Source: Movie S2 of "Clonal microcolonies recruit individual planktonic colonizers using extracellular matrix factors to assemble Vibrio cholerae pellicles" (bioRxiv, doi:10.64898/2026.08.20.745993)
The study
The authors culture V. cholerae in thin liquid layers and use confocal timelapse imaging of the air-liquid interface to study how pellicles, the bacterial communities on liquid surfaces, form and which cell-surface and secreted factors are involved.

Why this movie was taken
It compares two additions to cultures of the ΔmshA mutant, which does not make Type IV MSHA pili. Left panel: BSA, the control (1 mg/mL in the matching figure). Right panel: purified Bap1Δ57aa (1 µM), a version of a secreted biofilm adhesin that lacks a hydrophobic surface-binding loop but still binds vibrio polysaccharide (VPS). White is fluorescence from the bacteria, labelled mScarlet-I in the frames (the matching figure legend says mNeonGreen). The view is of the air-liquid interface, probably through a 20x objective. The printed clock, read as hours:minutes, runs from 03:24 to 05:48 in the usable frames; the methods give 20-30 min steps for 20x movies. Scale bar 50 µm.

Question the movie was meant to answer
Does adding Bap1Δ57aa, compared with BSA, change how many ΔmshA cells are at the air-liquid interface, and where they are, over time?

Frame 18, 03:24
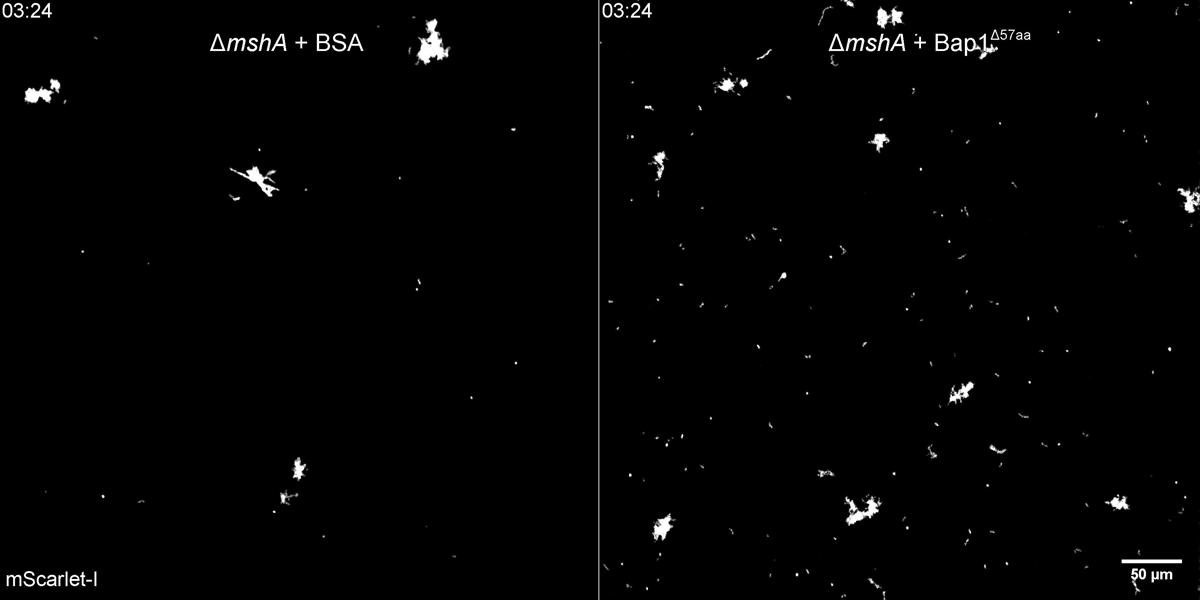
Vibrio cholerae is building, or failing to build, a pellicle: a community of cells at the air-liquid interface, where oxygen is plentiful. In work on solid surfaces, flagellar swimming brings cells to the surface, MSHA pili help them attach (PMC8282333), and secreted vibrio polysaccharide (VPS) then holds daughter cells together, with matrix proteins such as Bap1 binding VPS and anchoring the biofilm (PMC10102183). These ΔmshA cells lack the pili, so the experiment asks whether added Bap1Δ57aa changes their occupancy of the interface. Because the protein lacks its hydrophobic surface-binding loop but still binds VPS, any effect beyond BSA would point to VPS binding or another remaining property of the protein.

At 03:24 both populations are sparse, but they already differ. With BSA, the interface holds a handful of compact clusters, one with strand-like extensions, and few single cells; several of those are undivided spots that have sat in place since the start, so they are probably non-growing cells or particles. With Bap1Δ57aa, about ten clusters share the interface with many more singles and short chains. The clusters are mainly clonal microcolonies: in both fields most grew in place from one or a few founders visible by about 01:12 to 02:00, though close founders can merge. Both fields began with only a few objects, and the dispersed cells with Bap1Δ57aa built up after about 02:24. That timing favours later arrival or retention over a denser start, although local variation between two fields remains possible.

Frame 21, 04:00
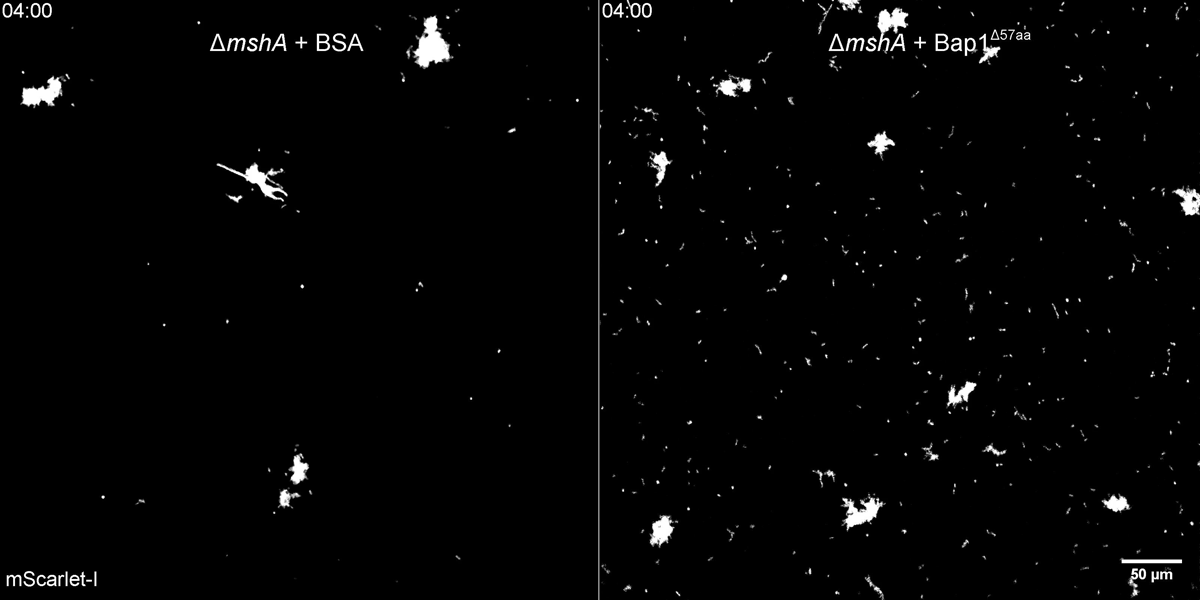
With Bap1Δ57aa, ΔmshA cells are accumulating at the interface, mainly as dispersed singles and short chains, more than doubling since 03:24; with BSA, the gain is far smaller. By 04:00 many new cells occupy gaps that were empty before. A large share of the clear objects at 04:00 lie more than 10 µm from anything visible 12 minutes earlier, so they were probably recruited from the liquid below rather than born from neighbours. Several earlier cells hold their positions and lengthen into short chains, and one small branched group gains a new arm, so division of retained cells probably adds to the gain.

With BSA, open interface gains only a few singles, and most new small groups sit close to existing clusters, as shed daughters or as cells captured there. Several of the singles that stay put have not divided since the start, so they say little about retention of growing cells. The clusters themselves grow well: their projected area rises by roughly three quarters, close to the near doubling of clusters with Bap1Δ57aa, and the longest strand extends from about 25 to 36 µm. Growth at the interface is therefore not what the control lacks; capture of newcomers probably is. Added protein might help through VPS on cell surfaces, but these images do not show VPS. A brief dimming in both cultures near 03:36 is probably focus.

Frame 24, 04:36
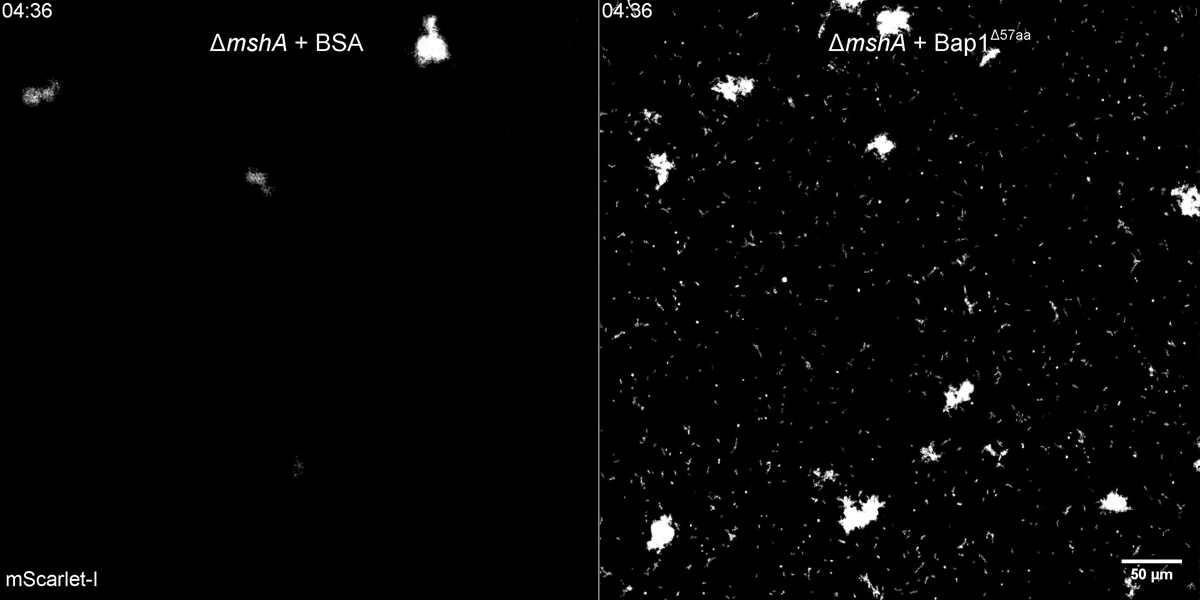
With Bap1Δ57aa, ΔmshA cells keep colonizing the interface and now spread over nearly all of it as a sparse, even layer, although the cells themselves cover only about 2% of its area. The gain is steady rather than a burst: more objects appear at 04:12, 04:24 and again at 04:36, when the image is slightly dimmer. At 04:24 about a quarter of the clear objects lie more than 10 µm from any seen at 04:12, which favours capture from the liquid, while several small branched groups thicken as daughters stay beside their parents. Established clusters expand without moving, by about 40% in projected area over these 36 minutes. The cells do not collapse into the clusters, so the added protein probably promotes attachment to the interface more than large-scale clumping.

With BSA, no comparable layer forms through 04:24. The later fading should not be read as dispersal: separate clusters dim in place, becoming grainy, and the bulkiest stays brightest, as expected if the interface drifts out of focus. Single cells would be lost from view first, so the empty control field at 04:36 exaggerates the difference.

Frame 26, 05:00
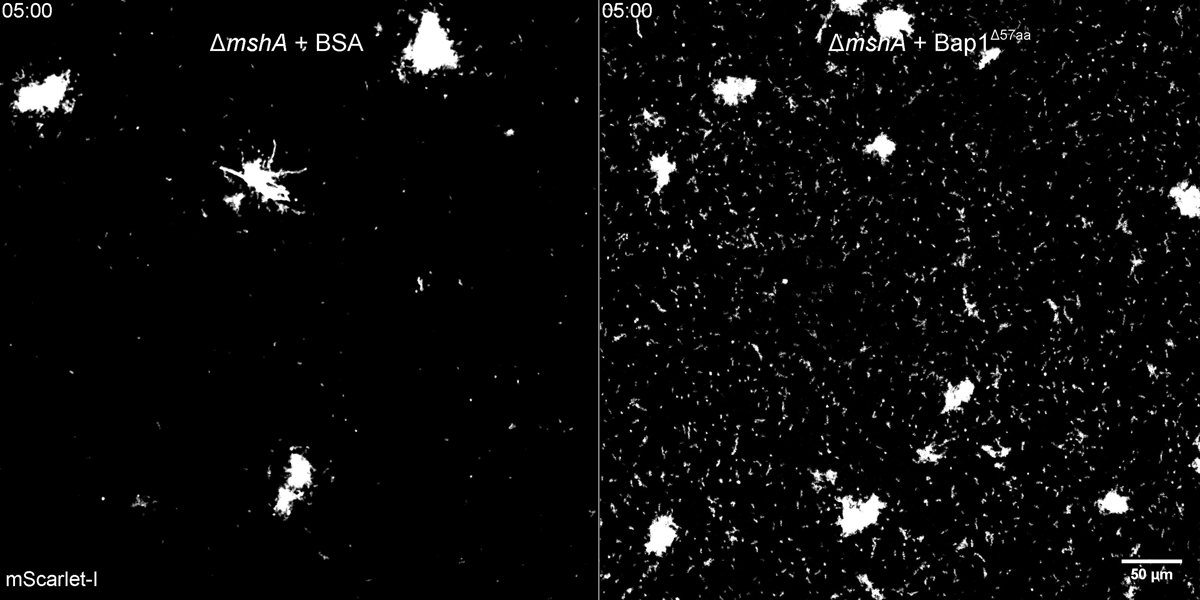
With Bap1Δ57aa, ΔmshA cells keep filling the interface: singles and short chains become denser at 04:48 and again at 05:00. The large clusters hold position and also grow, by roughly 40% in projected area, but most of the gain in cell number is in the dispersed layer, whose density is nearly the same beside clusters as far from them. Retained cells are probably dividing while others arrive from below; as the gaps shrink, position alone separates these sources less well.

With BSA, the clusters reappear at their old sites with crisp edges, which supports focus loss rather than dispersal at 04:36. With single cells resolved again, 05:00 gives a fairer comparison: the control holds scattered cells, but roughly ten times fewer. They are not spread evenly; cells are about three times denser within 5 to 30 µm of a cluster than beyond 60 µm. Daughters shed from the clusters could explain this, or adhesin the clusters secrete could capture passers-by; on solid surfaces, Bap1 from a biofilm is proposed to recruit bystander cells in this way (PMC3161981). The radiating cluster now bears two long new-looking strands, only faintly seen at 04:24 and 04:48, probably chains of daughters that stayed attached. Control cells can thus grow and cohere without MSHA or added adhesin; what remains poor is spread across the interface. Because refocusing reveals existing cells, the apparent control surge cannot be read as rapid recruitment.

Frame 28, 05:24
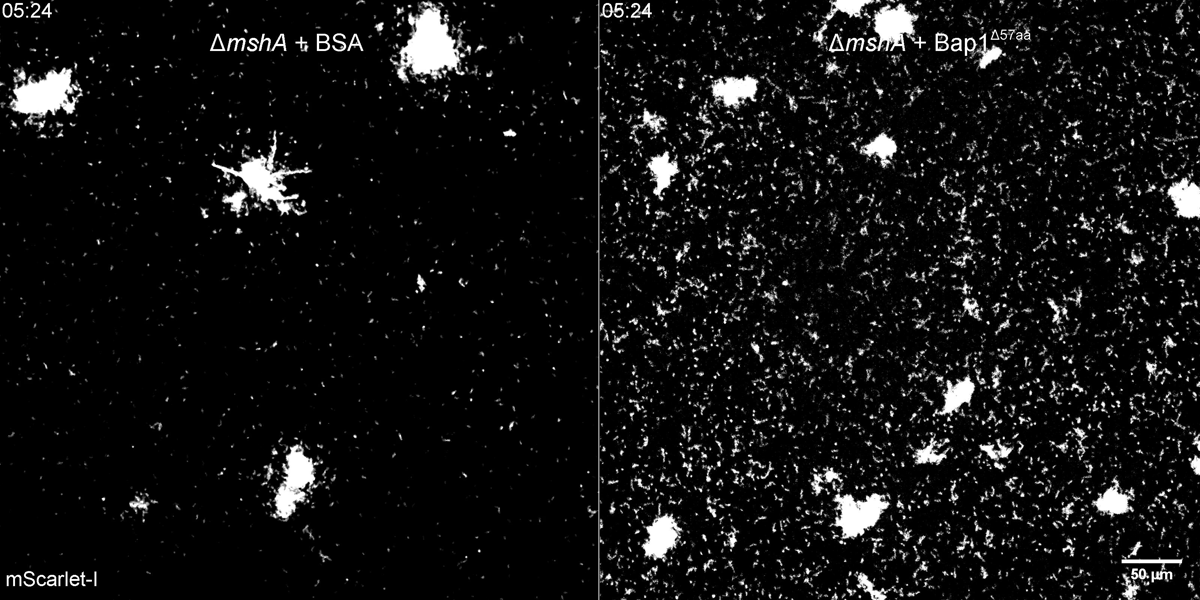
ΔmshA cells with BSA now increase across the open interface, so without pili or added adhesin their colonization is weak and late rather than absent. Scattered cells rise by 05:12 and more than double again by 05:24. Many are singles far from any cluster, probably from a growing population in the liquid below, but density is still more than twice as high within 5 to 30 µm of a cluster as beyond 60 µm. Cells detected here do not simply pass by: after chance overlap is allowed for, about 70% of those clear at 05:00 are still in place at 05:12, the same as with Bap1Δ57aa. What differs most is therefore probably how many attach, although brief visits between frames would go unseen. Clusters were already sharp at 05:00, so refocusing alone is unlikely to explain the gain. The control clusters enlarge, and the strands of the radiating one lengthen by only a few micrometres.

With Bap1Δ57aa, the much denser layer keeps filling in evenly, and neighbouring singles and chains now touch as small branched patches. Local division of retained cells probably contributes more as gaps close. The large clusters expand by about a quarter, so they are growing too, but the protein's advantage still lies in the dispersed layer.

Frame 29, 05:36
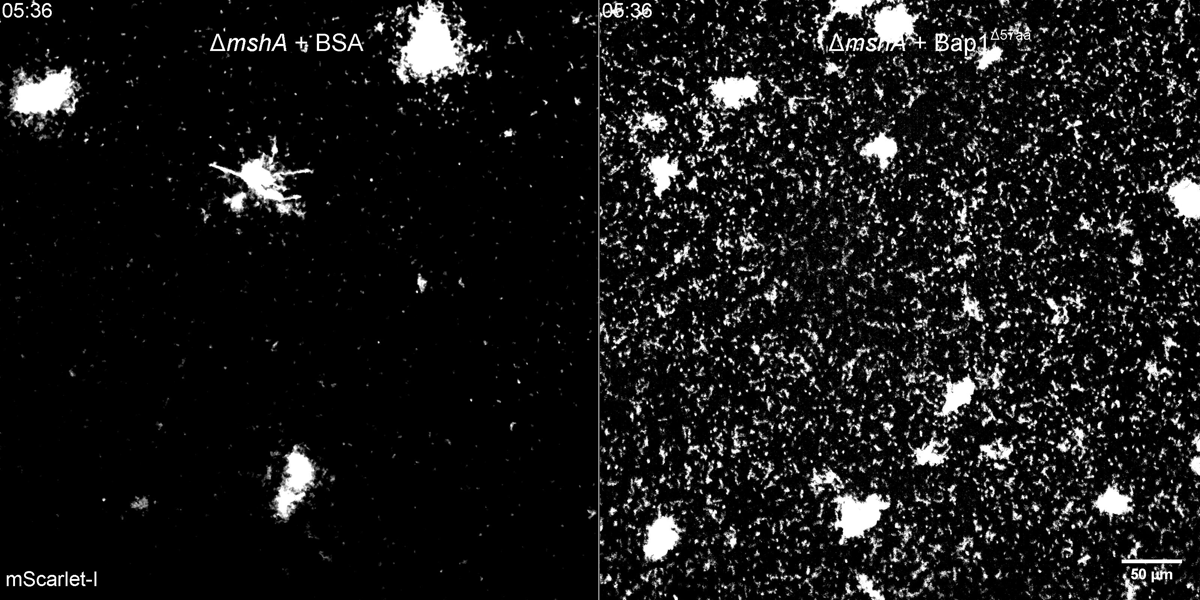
With Bap1Δ57aa, the interface-bound ΔmshA layer becomes somewhat denser, and many of its members are clearly being held. Branched groups and curved chains keep their places from 05:24, while additional singles and short chains appear between them. Stable positions fit retention, perhaps through the protein binding VPS on the cells, with daughters staying beside their parents and newcomers filling the remaining gaps. An isolated bright round body also stays put, but it has not multiplied since before 03:24 and is probably a swollen, non-growing cell. Much of the apparent rise is better focus: the lit area grows by about 60% while the number of separate objects grows by less than a fifth, and existing cells brighten in place. Touching cells also merge, so neither number is a pure growth rate. The large clusters expand by only about a tenth.

With BSA, the scattered population thins instead of building on its 05:24 gain. About half of the cells that were clear at 05:24 are still in place, so the control does retain some residents. The rest have left, moved or dropped below detection; a small cluster that fades in place shows that focus explains part of the loss. The remaining cells are still denser around the clusters than in the open interface.

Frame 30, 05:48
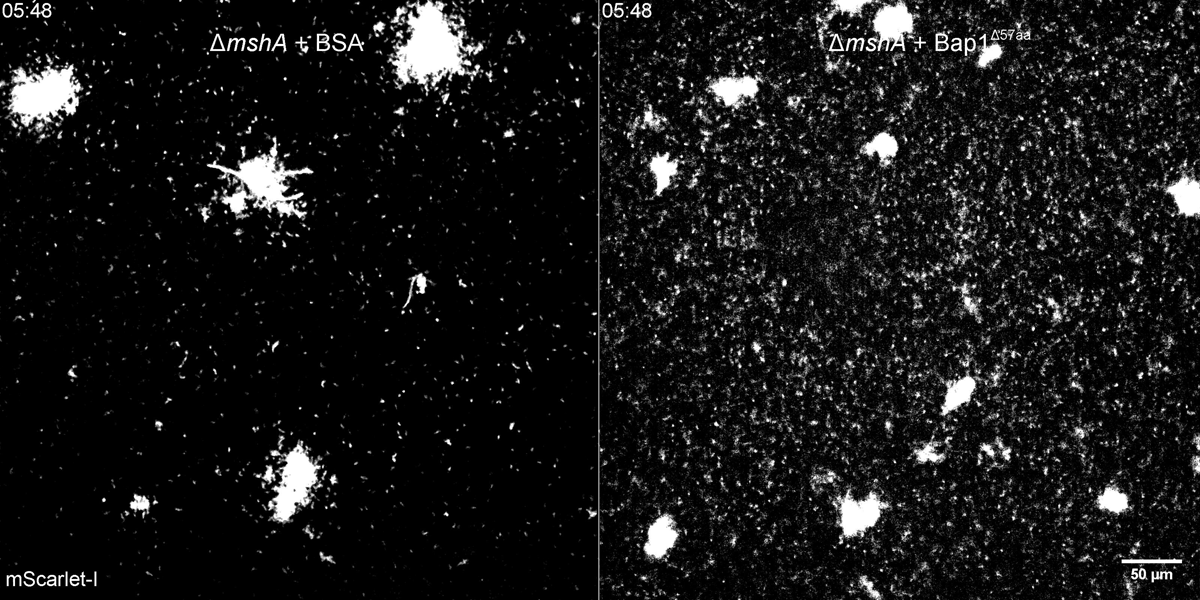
The ΔmshA cells with BSA occupy more of the interface than the 05:36 view suggested, as scattered singles and a few short chains between the clusters. About half of the clear cells stand where signal was already visible at 05:36, and an elongated cell in open space and two small clusters brighten in place, so part of the surge is refocusing onto residents. Around 40% stand where nothing was visible at 05:24 or 05:36 and are probably arrivals or newly resolved cells; most of the 05:24 cells that had vanished do not come back, which fits some turnover. The population is still more than twice as dense close to clusters as far away. A strand about 30 µm long now extends from one small cluster. Division could hardly build it in 12 minutes, so a chain or filament already formed probably attached or came into focus. Looser cells also fringe the large clusters.

With Bap1Δ57aa, the dispersed layer looks dimmer and grainy, but its branched groups persist as haze in place and the large clusters remain. That fits focal drift better than detachment. Even so, this layer remains denser, more continuous and more evenly spread than the control, supporting greater interface occupancy with the added protein, though the mechanism remains untested here.

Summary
*V. cholerae* must reach the air-liquid interface, attach, and multiply to build a pellicle. Without MSHA pili, ΔmshA cells attach poorly. Both fields start with a few cells, and most clusters then grow in place from one or a few founders. With BSA, biomass stays mainly in a few fixed clusters, whose area rises about fourfold between 03:24 and 05:00. The near-empty field at 04:36 is best explained by focus loss, because the clusters return in place. Scattered cells increase late, from 05:00, and are concentrated around the clusters.

With Bap1Δ57aa, singles and short chains are already more numerous at 03:24. They spread across most of the interface by 04:36, become denser at 05:00, and by 05:36 form a dense, even field of cells and small branched patches covering about 17% of the area between clusters. New cells far from any earlier cell suggest capture from the liquid, while lasting branched groups suggest retained daughters. The protein may hold cells through VPS, but neither is imaged here. At 05:48 focus probably worsens; massive detachment is unlikely.

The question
Yes, within these two fields: Bap1Δ57aa is associated with many more ΔmshA cells at the interface, about tenfold at 05:00 and roughly fivefold or more at 05:24. Location changes too. Control cells are two to three times denser within 5 to 30 µm of a cluster than beyond 60 µm at 05:00 and 05:24, whereas protein-treated cells are almost evenly spread. Clusters grow about equally in both, and cells clear at 05:00 stay in place for the next 12 minutes equally often, so the protein probably acts mainly on how many cells attach. 04:36 is not a fair comparison, and focus differs between the fields at 05:36 and 05:48. One field per condition gives no replication, visits between frames are unseen, and this movie cannot show that VPS binding is responsible. A companion clip points that way: with the same protein, four ΔmshA cells that make VPS but not Bap1 or RbmC stay fixed for seconds, while no ΔmshA ΔvpsL cell does.

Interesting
1. Control cells gather around their clusters, a gradient that added protein nearly abolishes. Clusters may secrete Bap1 or RbmC that captures newcomers nearby; purified Bap1 recruits bystanders on solid surfaces, where BSA does not (PMC3161981). Shed daughters are the main alternative. The gradient is clear in this field, its cause is not. Mixing two colours of cells, with clusters that can or cannot make the adhesins, would separate them.

2. Clusters and many small groups hold position for long periods on a liquid surface, where free bacteria should drift or diffuse. An interfacial film of protein or matrix may immobilize them. Persistence is clear in both fields; the film is a guess. Tracking tracer beads at the interface, with and without cells or added protein, would measure its stiffness.

3. One control cluster carries straight radiating strands: one is present at 03:24 and lengthens by 04:00, and two more stand out by 05:00. They could be unseparated chains, filamentous cells or aligned matrix-bound cells. Their presence is fairly certain, their identity is not. Membrane and DNA stains at higher magnification would distinguish chains from filaments; VPS staining would test for matrix.

